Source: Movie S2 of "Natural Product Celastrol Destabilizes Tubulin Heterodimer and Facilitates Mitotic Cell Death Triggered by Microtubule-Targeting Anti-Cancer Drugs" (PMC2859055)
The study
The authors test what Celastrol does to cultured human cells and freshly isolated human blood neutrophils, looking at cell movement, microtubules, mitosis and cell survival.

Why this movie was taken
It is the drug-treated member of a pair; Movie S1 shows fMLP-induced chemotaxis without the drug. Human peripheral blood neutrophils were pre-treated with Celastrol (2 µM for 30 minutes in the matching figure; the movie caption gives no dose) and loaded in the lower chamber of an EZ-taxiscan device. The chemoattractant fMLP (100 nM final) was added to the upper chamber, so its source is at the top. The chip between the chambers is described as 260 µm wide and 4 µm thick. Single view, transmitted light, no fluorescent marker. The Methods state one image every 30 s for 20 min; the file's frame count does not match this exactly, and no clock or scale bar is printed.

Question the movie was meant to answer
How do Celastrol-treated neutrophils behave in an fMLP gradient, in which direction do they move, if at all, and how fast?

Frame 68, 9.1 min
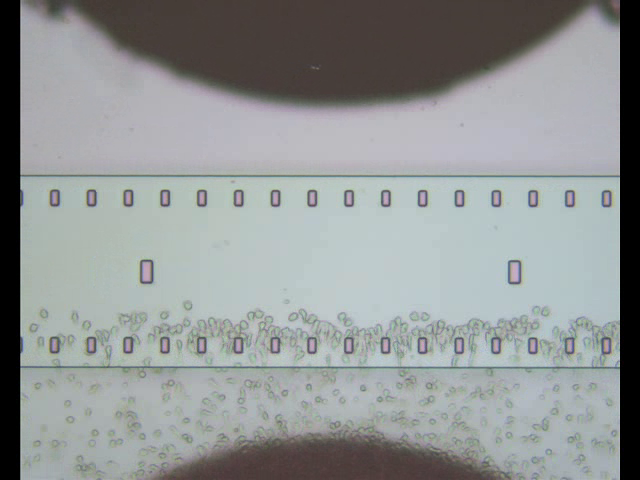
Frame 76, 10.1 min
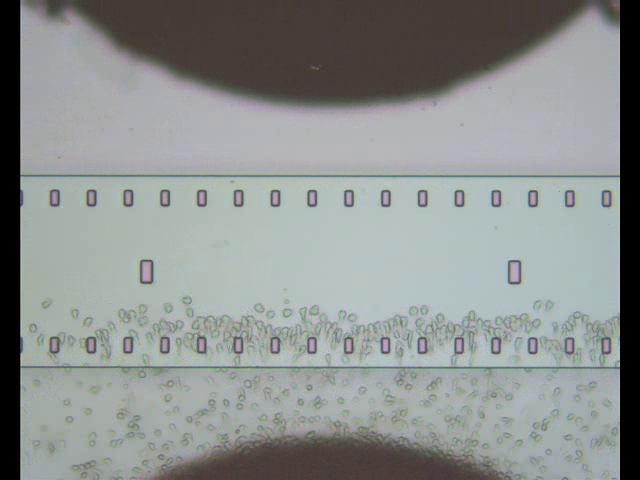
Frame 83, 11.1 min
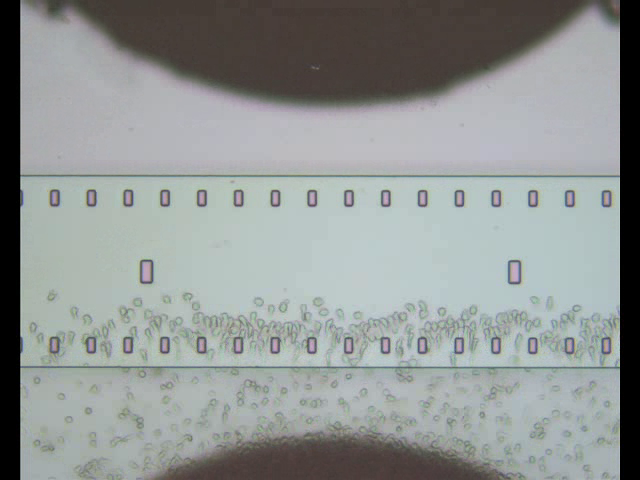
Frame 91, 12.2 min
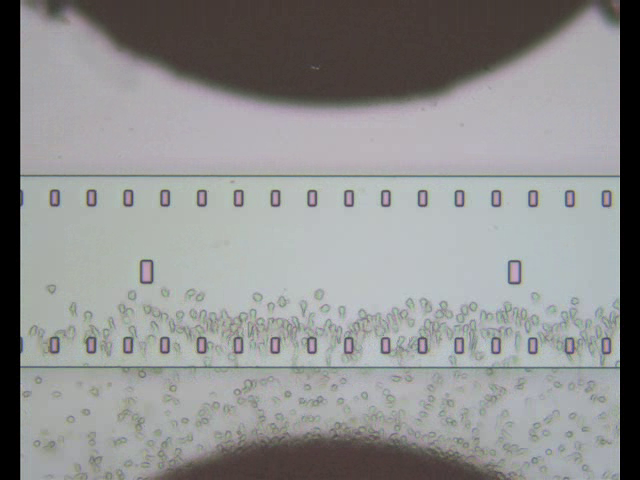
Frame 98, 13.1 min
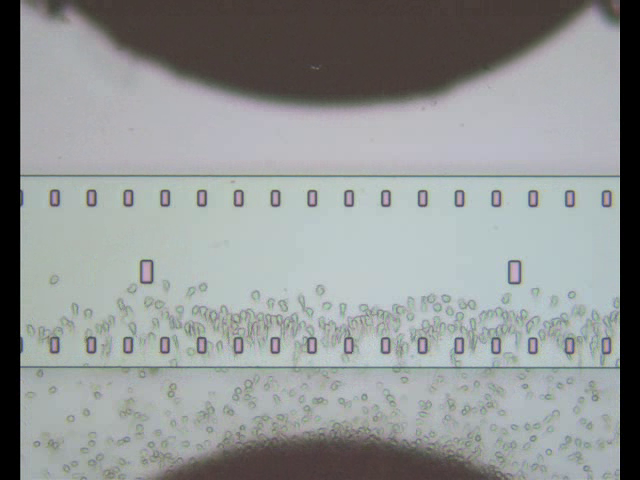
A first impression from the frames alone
Stretched shape follows position behind the front more closely than local crowding. The summary offers slow rear release or crowding for the stretched followers. Some late cells just inside the entrance and beside the first posts have few neighbours but are still narrow or tadpole-shaped, while most equally isolated leaders are compact. Lateral squeezing therefore cannot be the whole cause. Inference: shape may depend on local fMLP level or steepness, time since entry, signals or matrix left by earlier cells, or slower rear release in late entrants. The tailed central leader is an exception, so the rule is only statistical.

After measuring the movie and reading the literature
Stretched neutrophils keep their shape and climb slower
Stretched neutrophils lie somewhat more often behind the front, with or without the drug, and each tracked cell largely keeps its shape for minutes and climbs more slowly if stretched; why they end up at the back is not settled.

The first reader saw narrow, tailed neutrophils near the entrance of the drug movie and compact ones in front, and argued that squeezing cannot be the whole reason.

What speaks against it comes first. The exact contrast, isolated leaders against isolated cells near the entrance, goes the right way (about 1 of 19 against 4 of 9 cells elongated) but is not significant (p=0.17). Among 34 well-separated tracked cells position has no detectable effect.

Over all measurable cells the trend is there but modest. Aspect ratio rises with distance behind the local front (rho 0.29, 462 observations) and falls with gap (-0.25). In a joint regression position keeps its effect and gap is borderline, with overlapping intervals. Counted per cell, position gives 0.22 (135 cells). "More closely than crowding" is not established. Touching cells could not be measured.

The untreated movie shows a related trend, clear in vertical elongation (0.35) and weak in aspect ratio (0.14), with no gap effect. In 112 cells matched for position, gap and density, vertical elongation keeps it (0.44) and aspect ratio does not (0.09, p=0.33). The reader's refuting condition, the same rule in untreated cells, is thus met on one shape measure only. A Celastrol-specific rule is neither shown nor excluded.

Following individuals is more informative. A cell largely keeps its shape: early and late aspect ratio correlate at 0.71 (44 treated cells) and 0.54 (73 untreated), and this survives removal of position, gap and density. Stretched cells climb more slowly in both movies (-0.39 and -0.33), though by count it is modest: 10 of 18 stretched against 7 of 18 compact treated cells are below median speed. Cells do not generally become rounder as they climb; 23 of 32 treated tracks became longer. That counts against a gradual effect of position in the gradient, but too few tracks begin near the entrance to exclude an effect there.

Do slow stretched cells then drift to the back? The direct test is mixed. Untreated stretched cells lose rank (0.34, 73 cells); treated ones do not detectably (0.17, p=0.28), and of treated cells starting near the front 4 of 8 stretched and 8 of 18 compact fell back. Early slowness predicts later stretching better than the reverse. So sorting is my leading account at only about 40%; entry conditions and crowding remain open. Rear release is inferred, not tested.

The source paper reports speed only. That long-tailed neutrophils are slow is known, also in this device. What is left is shape persistence and a weak position trend in one movie per condition. Interest is low.

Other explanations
1. Entry or local environment (slit entrance, low fMLP, recent entry), about 30%, may add to the above. For: S2 observations 35-60 µm deep are the most stretched (50% AR >1.8, n=18); S1 trailing cells near the entrance are more axial than leaders (31 against 15 cells, 1.10 against 0.86, p=0.003; AR itself p=0.30). Only 2 of 6 S2 and 4 of 11 S1 tracks starting below 70 µm became more elongated; too few to test. Against: over all depths 23 of 32 S2 tracks became more elongated while climbing (p=0.008) and 21 of 46 S1 tracks did (p=0.67), not a gradual rounding; the seven shallowest S2 observations (8-35 µm) were round (AR 1.15). Tests needed: fMLP imaging and uniform fMLP; not available.
2. Lateral crowding alone, about 20%. For: gap effect in S2 (-0.25; -0.21 in matched cells); touching cells are unmeasured, and the isolated subset shows no significant per-cell position effect. Against: no such effect in S1 (0.01; matched +0.14, p=0.14).
3. Segmentation artefact, about 5%: contact sheets and three thresholds argue against.
4. Signals or matrix left by earlier cells, about 5%: untestable here.
5. Celastrol-specific position rule: not shown. Interaction 0.027 [-0.045, 0.106]; matched rho difference S2-S1 CI [-0.12, 0.43], so a difference is not excluded either. Treated cells are taller overall in matched cells (vertical elongation 1.33 against 1.00, 112 pairs), one movie each.

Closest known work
Nearest: PMC9630475 (passages opened): human neutrophils in the same EZ-TAXIScan device towards fMLF; H. pylori infection gives elongated, slow cells through failed uropod retraction, and blebbistatin or Y-27632 also gives elongated cells with a rear-retraction defect. Same: elongation goes with slowness. Left as new: minutes-long persistence of shape and the weak relation to place behind the front, also without drug.
PMC3808352 (passages opened): filamin-A-null mouse neutrophils polarise, fail to retract tails, are over twice as long and slower; Zigmond chamber; no position analysis in passages read.
PMC3882058 (passages opened): same 260 x 4 µm chip; PF1052-treated neutrophils were slowed and round; no position analysis in passages read.
PMC2808253 (abstract only): nocodazole-treated T cells lose a stable uropod.

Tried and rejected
Sorting by rank loss in S2: not detected. Absolute depth: weaker than distance behind the front in S2 and lost once gap is included (-0.022 [-0.066, 0.031]). Density: no independent effect in S2. Rounding while climbing: opposite in S2, absent in S1. Strict isolation: no significant S2 position effect, though S1 keeps it (AR 0.20, vertical 0.51). Three runs gave no data: 9 (memory), 10 (no output), 16 (coding error). Cannot be run: uniform fMLP, low-density loading, myosin or RhoA imaging, replicate movies.

